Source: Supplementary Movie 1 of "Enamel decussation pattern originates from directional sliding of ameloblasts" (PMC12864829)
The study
The authors use genetic lineage tracing in the continuously growing incisors of adult mice to follow ameloblasts, the epithelial cells that each build one enamel prism. Rodent inner enamel has prisms in sheets with alternating tilt (decussation), and the authors ask how this arrangement arises.

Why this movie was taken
It adds live imaging to their fixed-tissue images. An incisor explant from a Sox10CreERT2/R26Confetti mouse, in which tamoxifen makes Sox10-expressing cells and their descendants carry a fluorescent colour, was kept in medium at 37 °C and filmed in 3D by light sheet microscopy. One panel, one channel: red is RFP, in labelled ameloblasts that the authors treat as one clone; unlabelled cells are dark. The printed clock runs from 0 to about 3 h 20 min over 13 frames, so about 17 min per frame if evenly spaced. Scale bar 20 µm. The authors corrected sample drift in their live imaging; how fully here is not stated.

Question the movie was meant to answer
What do labelled ameloblasts do over a few hours, in position, shape and orientation, and do neighbouring groups behave alike?

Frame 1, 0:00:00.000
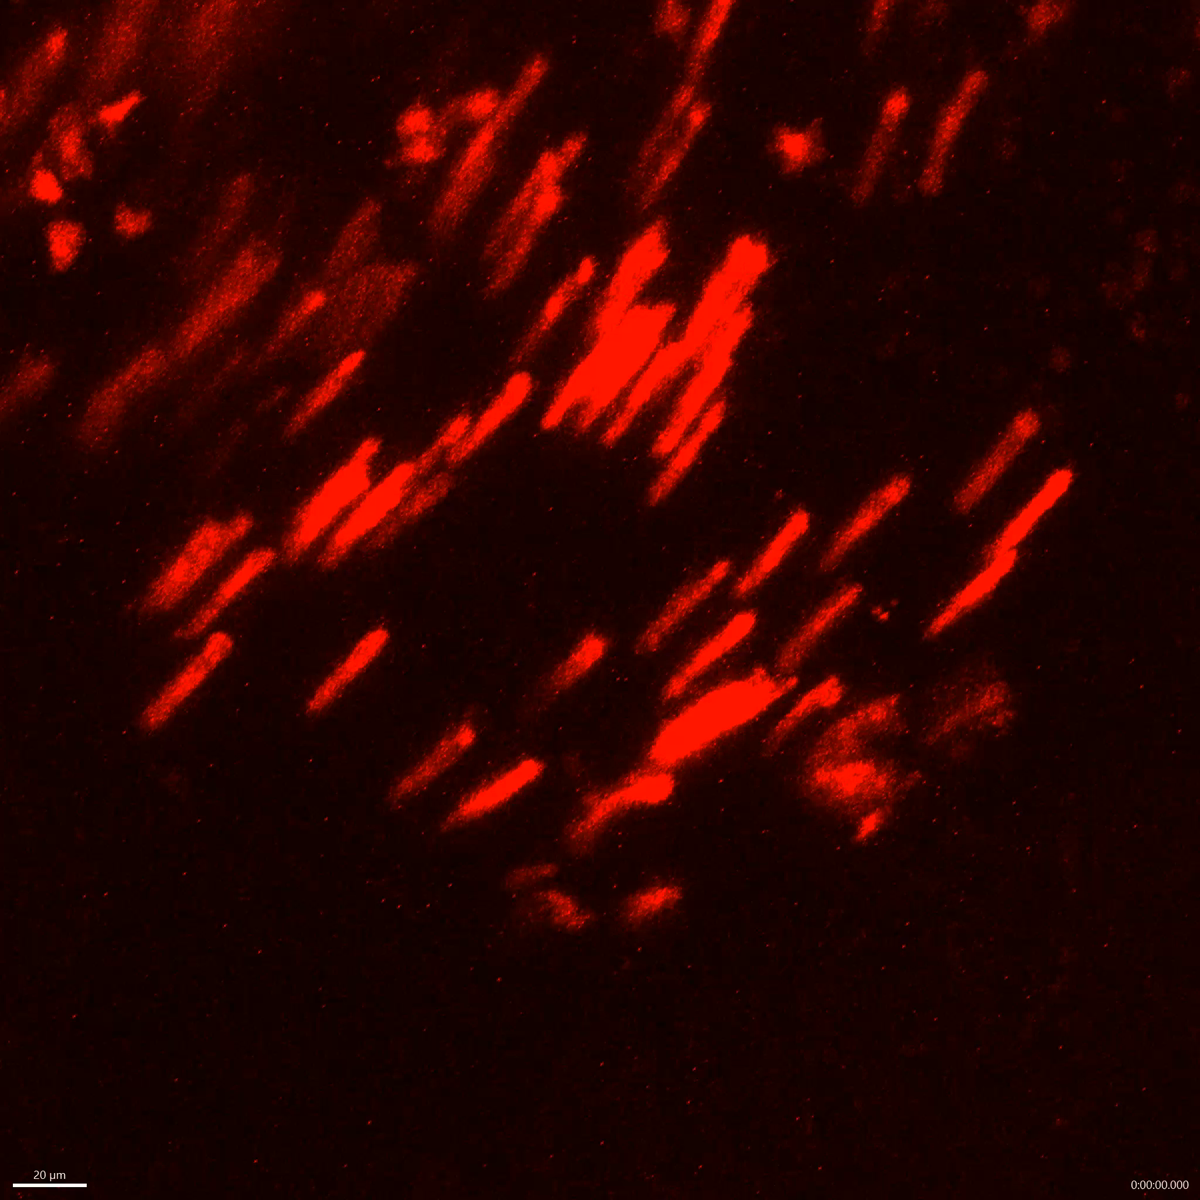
Ameloblasts form a single-layered epithelium of tall, narrow cells. During secretion, each cell's Tomes' process lays down enamel matrix and the cell retreats from the growing surface, so its path is recorded as a prism. In the rodent incisor, stem cells at the cervical loop keep supplying new ameloblasts. A long-standing model from fixed tissue and enamel structure holds that transverse rows of ameloblasts slide past one another in opposite directions, giving adjacent prism sheets opposite tilts. The experiment asks whether living cells shift, bend or tilt, and whether neighbouring groups differ.

At time zero, the RFP-labelled ameloblasts are slender rods, most about 25–35 µm long in this view, as expected of polarised columnar cells, though foreshortening may hide their full height. Nearly all lean the same way, but cells in the upper groups stand more steeply than those below; this could reflect real differences in tilt or the curvature of the tissue. Some labelled cells are packed in bundles, while others stand alone among unlabelled neighbours. If they are one clone, its members have dispersed, but one colour cannot exclude several founders. The few compact, rounded profiles are possibly stratum intermedium cells or ameloblasts seen end-on. A single frame cannot show movement.

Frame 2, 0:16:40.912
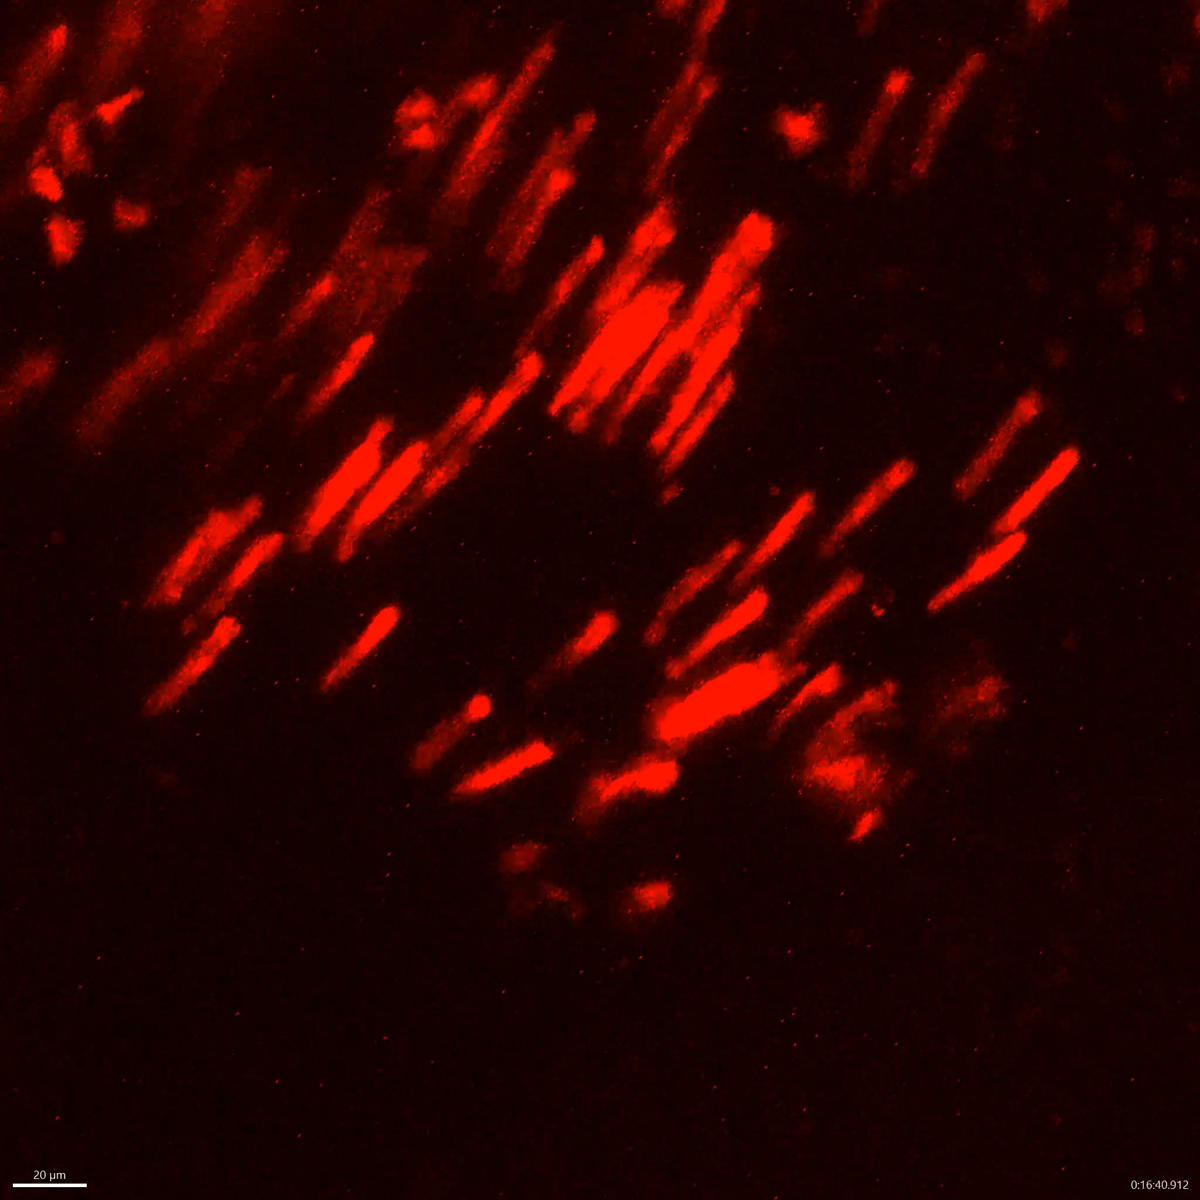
Over this interval the labelled ameloblasts move together rather than counter-sliding: most rods, both in the upper bundles and in the scattered lower group, shift about 5–8 µm the same way, mostly along their long axes, and many of the lower cells travel somewhat further than the upper bundles. This is probably not just uncorrected drift of a rigid sample, because the compact cells at the upper left and the labelled tissue at the lower right move only about 1–2 µm. One compact cell near the upper right travels with the rods, so the rounded profiles may not all belong to the same layer.

At 20 µm per hour or more, the shift is far too fast for ameloblasts retreating as they lay down enamel: at that pace they would cross the whole enamel thickness of a mouse incisor, about 120 µm (PMC6326826), in some six hours. A sheet-wide tissue deformation, such as relaxation of the explant after dissection, fits better. Active collective movement remains possible, since in another incisor explant study labelled ameloblasts moved together toward the tip (PMC10620228). Most rods keep their length and lean, and one interval cannot separate small changes in tilt or spacing from changes in optical overlap.

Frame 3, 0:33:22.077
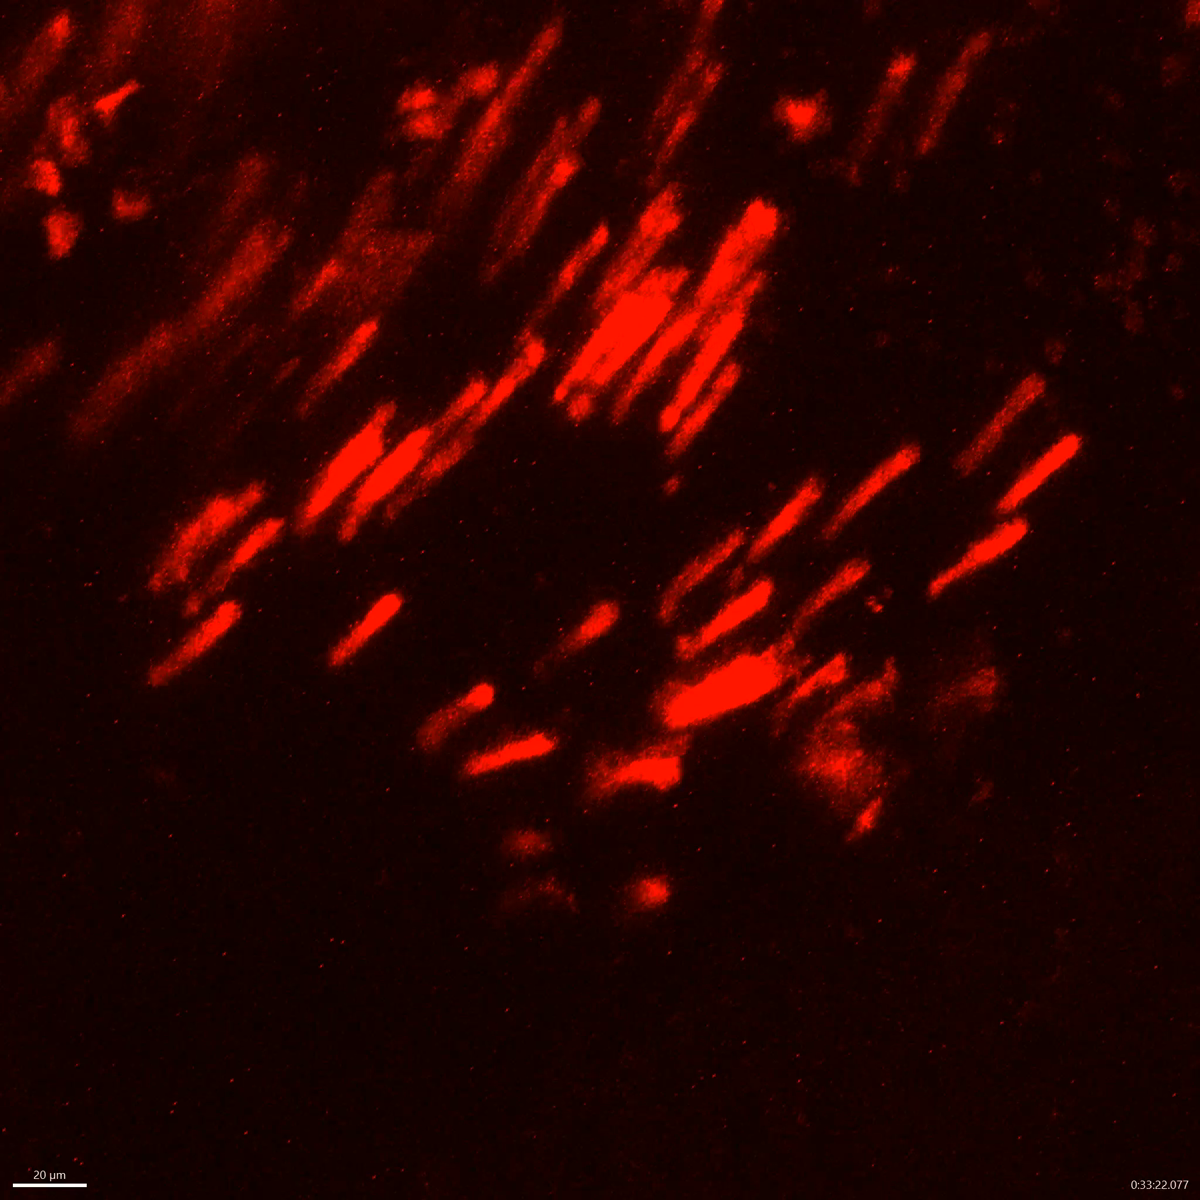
The ameloblasts continue as a coherent group, with no counter-sliding between neighbouring groups: upper bundles and scattered lower cells again move the same way, about 3–6 µm, somewhat less than before. The compact cells at the upper left and the labelled tissue at the lower right again shift less, so the explant is deforming as well as any residual drift. A slowing sheet fits elastic relaxation after dissection, but two intervals cannot exclude active collective movement.

In a few isolated lower cells, the trailing end advances more than the leading end, so they appear roughly 10% shorter, while others keep their length. These cells may be tilting toward the viewing axis or contracting slightly, though loss of signal from their dim tails could look the same. Most cells keep their lean, but one near the lower edge leans over by about 7°, as it also did in the first interval, so it is turning within the sheet rather than only being carried along. Bundle neighbours stay together, as expected if lateral junctions hold the epithelium intact. Any row-against-row sliding is therefore too small or too slow to detect here, or lies along the viewing axis.

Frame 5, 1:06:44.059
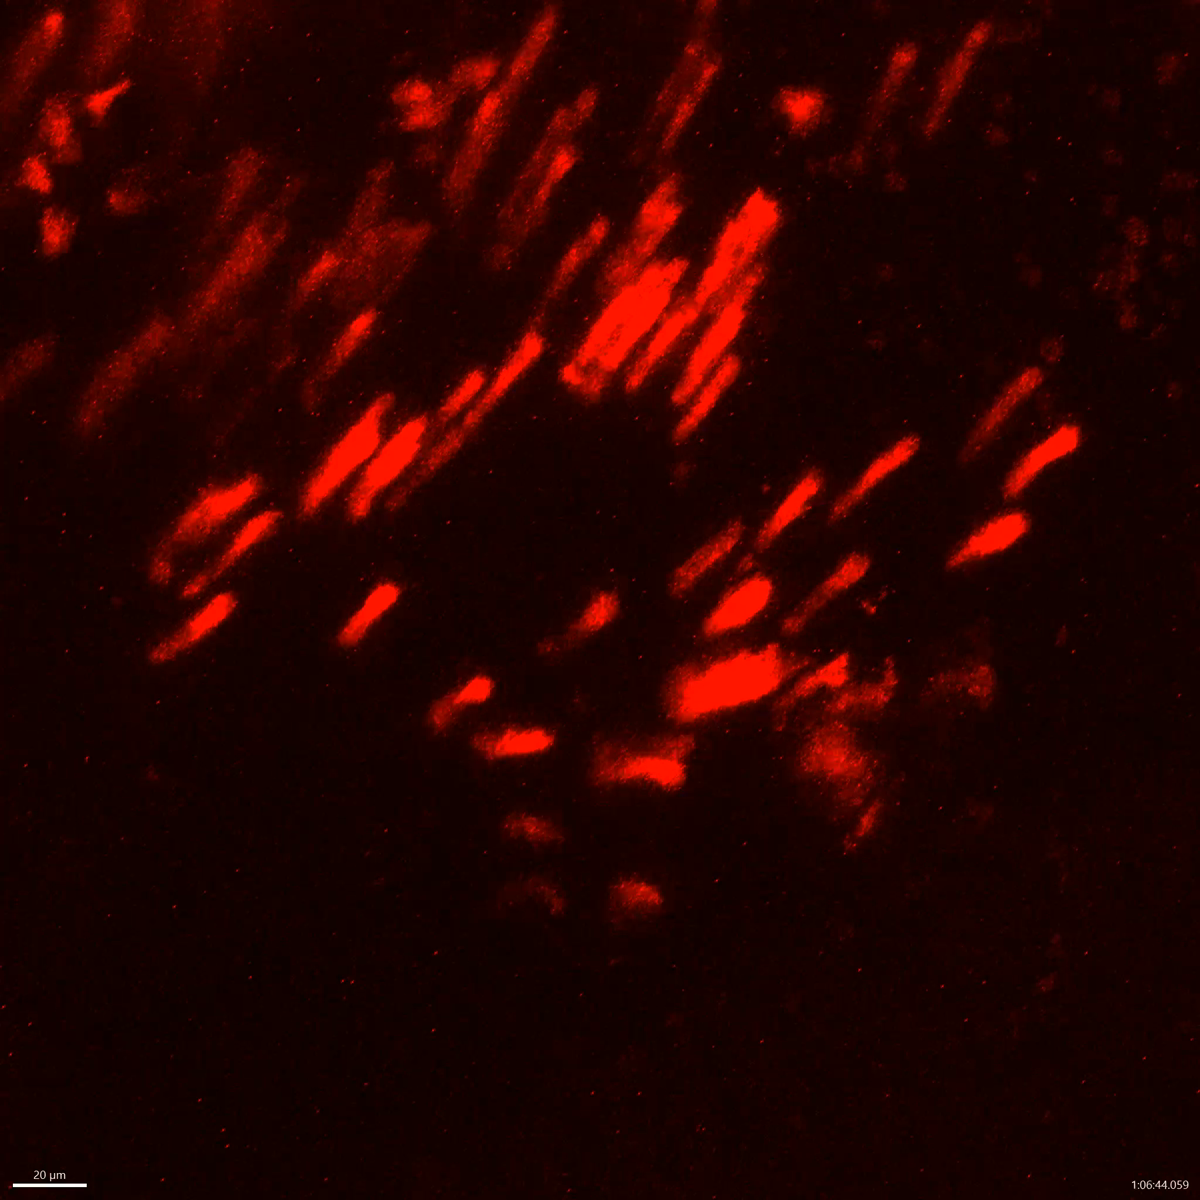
The labelled ameloblasts are slowing as a group, and individual shape change now stands out, especially in the scattered lower cells. Their leading ends shift only about 2–3 µm in 33 min, consistent with a relaxing explant, while many trailing ends catch up by about 4–6 µm. Several bright lower cells therefore progressively lose about 15–25% of their apparent length, and some look thicker. Upper bundles shorten much less.

Shortening in bright, sharply bounded cells makes the earlier idea of fading tails less likely. Thickening favours true axial contraction with volume roughly conserved, perhaps through actomyosin or loss of tension, over pure tilting, although optical spread could widen the profiles. Stress in culture is another possible cause.

One cell near the lower edge also leans over by about 10–15°, so orientation is not completely fixed. Neighbouring regions thus differ in degree of deformation, but no rows slide in opposite directions.

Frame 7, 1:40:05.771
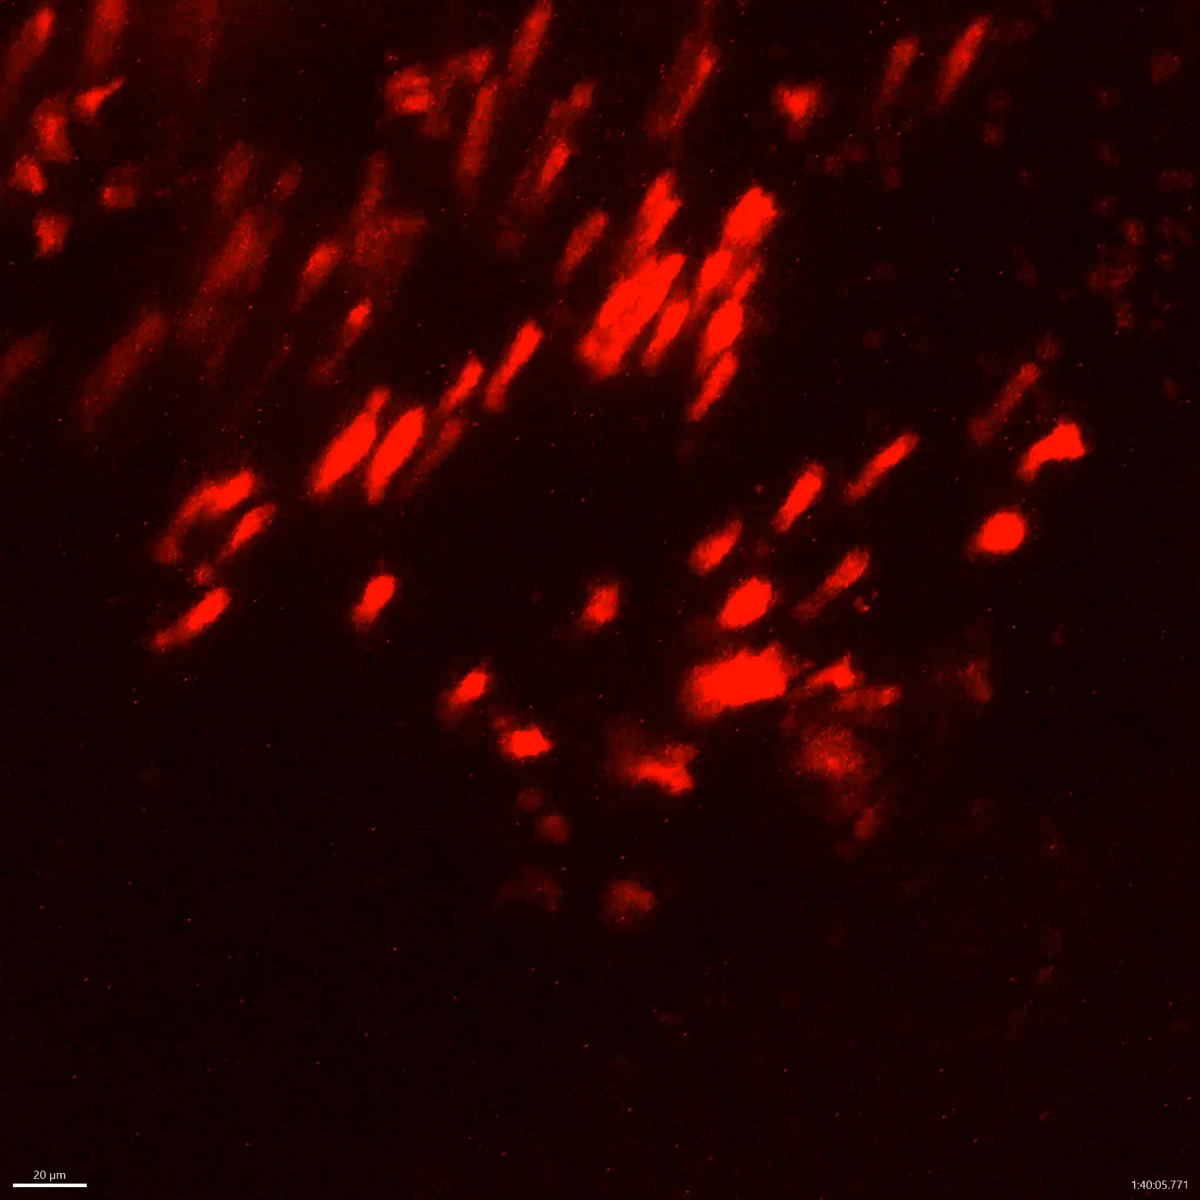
The labelled ameloblasts have largely stopped travelling together and are now losing their columnar shape. Their leading ends barely move (mostly under about 3 µm), while the trailing ends pull in by about 4–7 µm. One cell at the far right shortens by about a third and becomes almost oval, and its neighbour swells into a club. This widening strengthens the case for true contraction over tilt alone.

Shortening now reaches the upper region too. It is slight in the packed bundles but strong in some rods that stand apart from them, one of which drops from roughly 38 to 26 µm. Several bundled or end-to-end cells become separately visible, so some apparent long rods were probably two overlapping ameloblasts. A few upper cells also stand 5–10° steeper.

A small rounded piece lies behind one shortened cell on the left, possibly a bleb or a tail still joined by a thread too faint to see. Retraction of one end suggests lost anchorage or actomyosin contraction, and culture stress is increasingly plausible. The degree of shortening varies between neighbours. The upper bundles still creep forward by 2–3 µm while the large lower cluster only edges sideways, so the groups no longer travel together, but no rows counter-slide.

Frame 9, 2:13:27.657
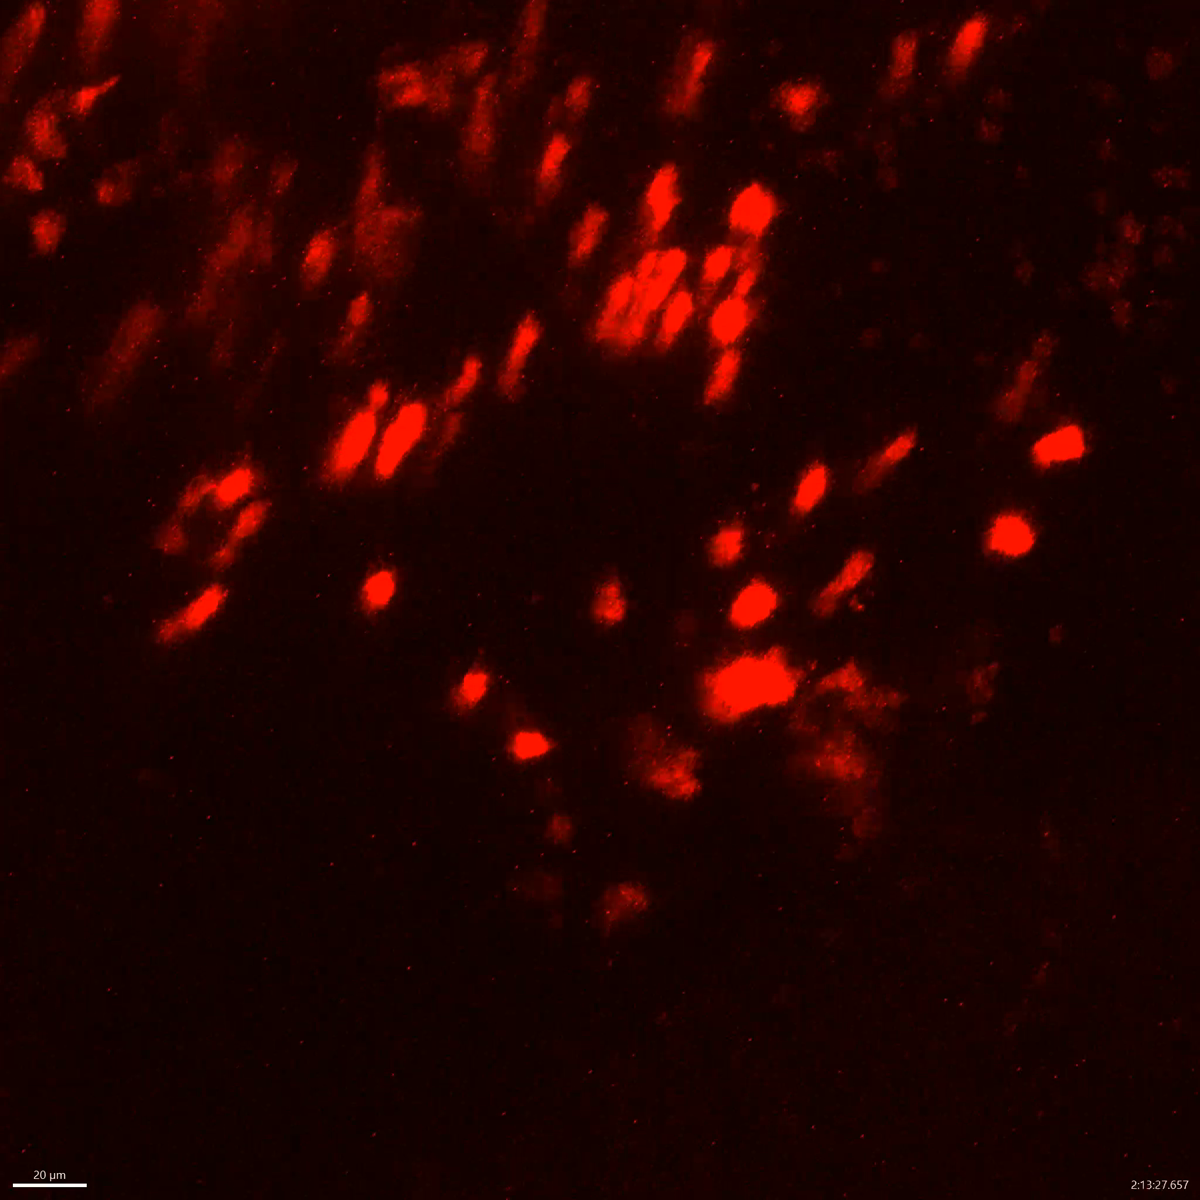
The ameloblasts continue to lose their columnar form almost in place, and shortening has spread strongly into the upper bundles. Most leading ends shift only 1–3 µm while trailing ends keep drawing in by about 3–6 µm. The far-right oval cell is now nearly round, about 12 µm across, and its club-shaped neighbour has become a compact block. Several upper cells round up while others shorten and stand roughly 5–15° steeper, and the brightest bundle resolves into separate cells with darker gaps.

Rounding across both regions fits lost anchorage or tension plus actomyosin contraction, probably from culture stress. But some smaller lower cells shorten without clearly widening, so tilting toward the viewing axis or fading tails may contribute there. The small piece behind the left cell now looks continuous with it, making a still-attached tail likelier than a detached bleb.

Neighbouring groups differ in the timing and degree of shortening, and two of them now begin to part: leading ends in the upper bundles go forward about 2 µm while the large lower cluster and the far-right round cell slip back about 1–1.5 µm and sideways about 2 µm. That is a separation across the unlabelled zone, not alternating rows sliding, and uneven tissue relaxation could produce it. Such rapid shape loss is unlikely to reflect normal prism-forming movement.

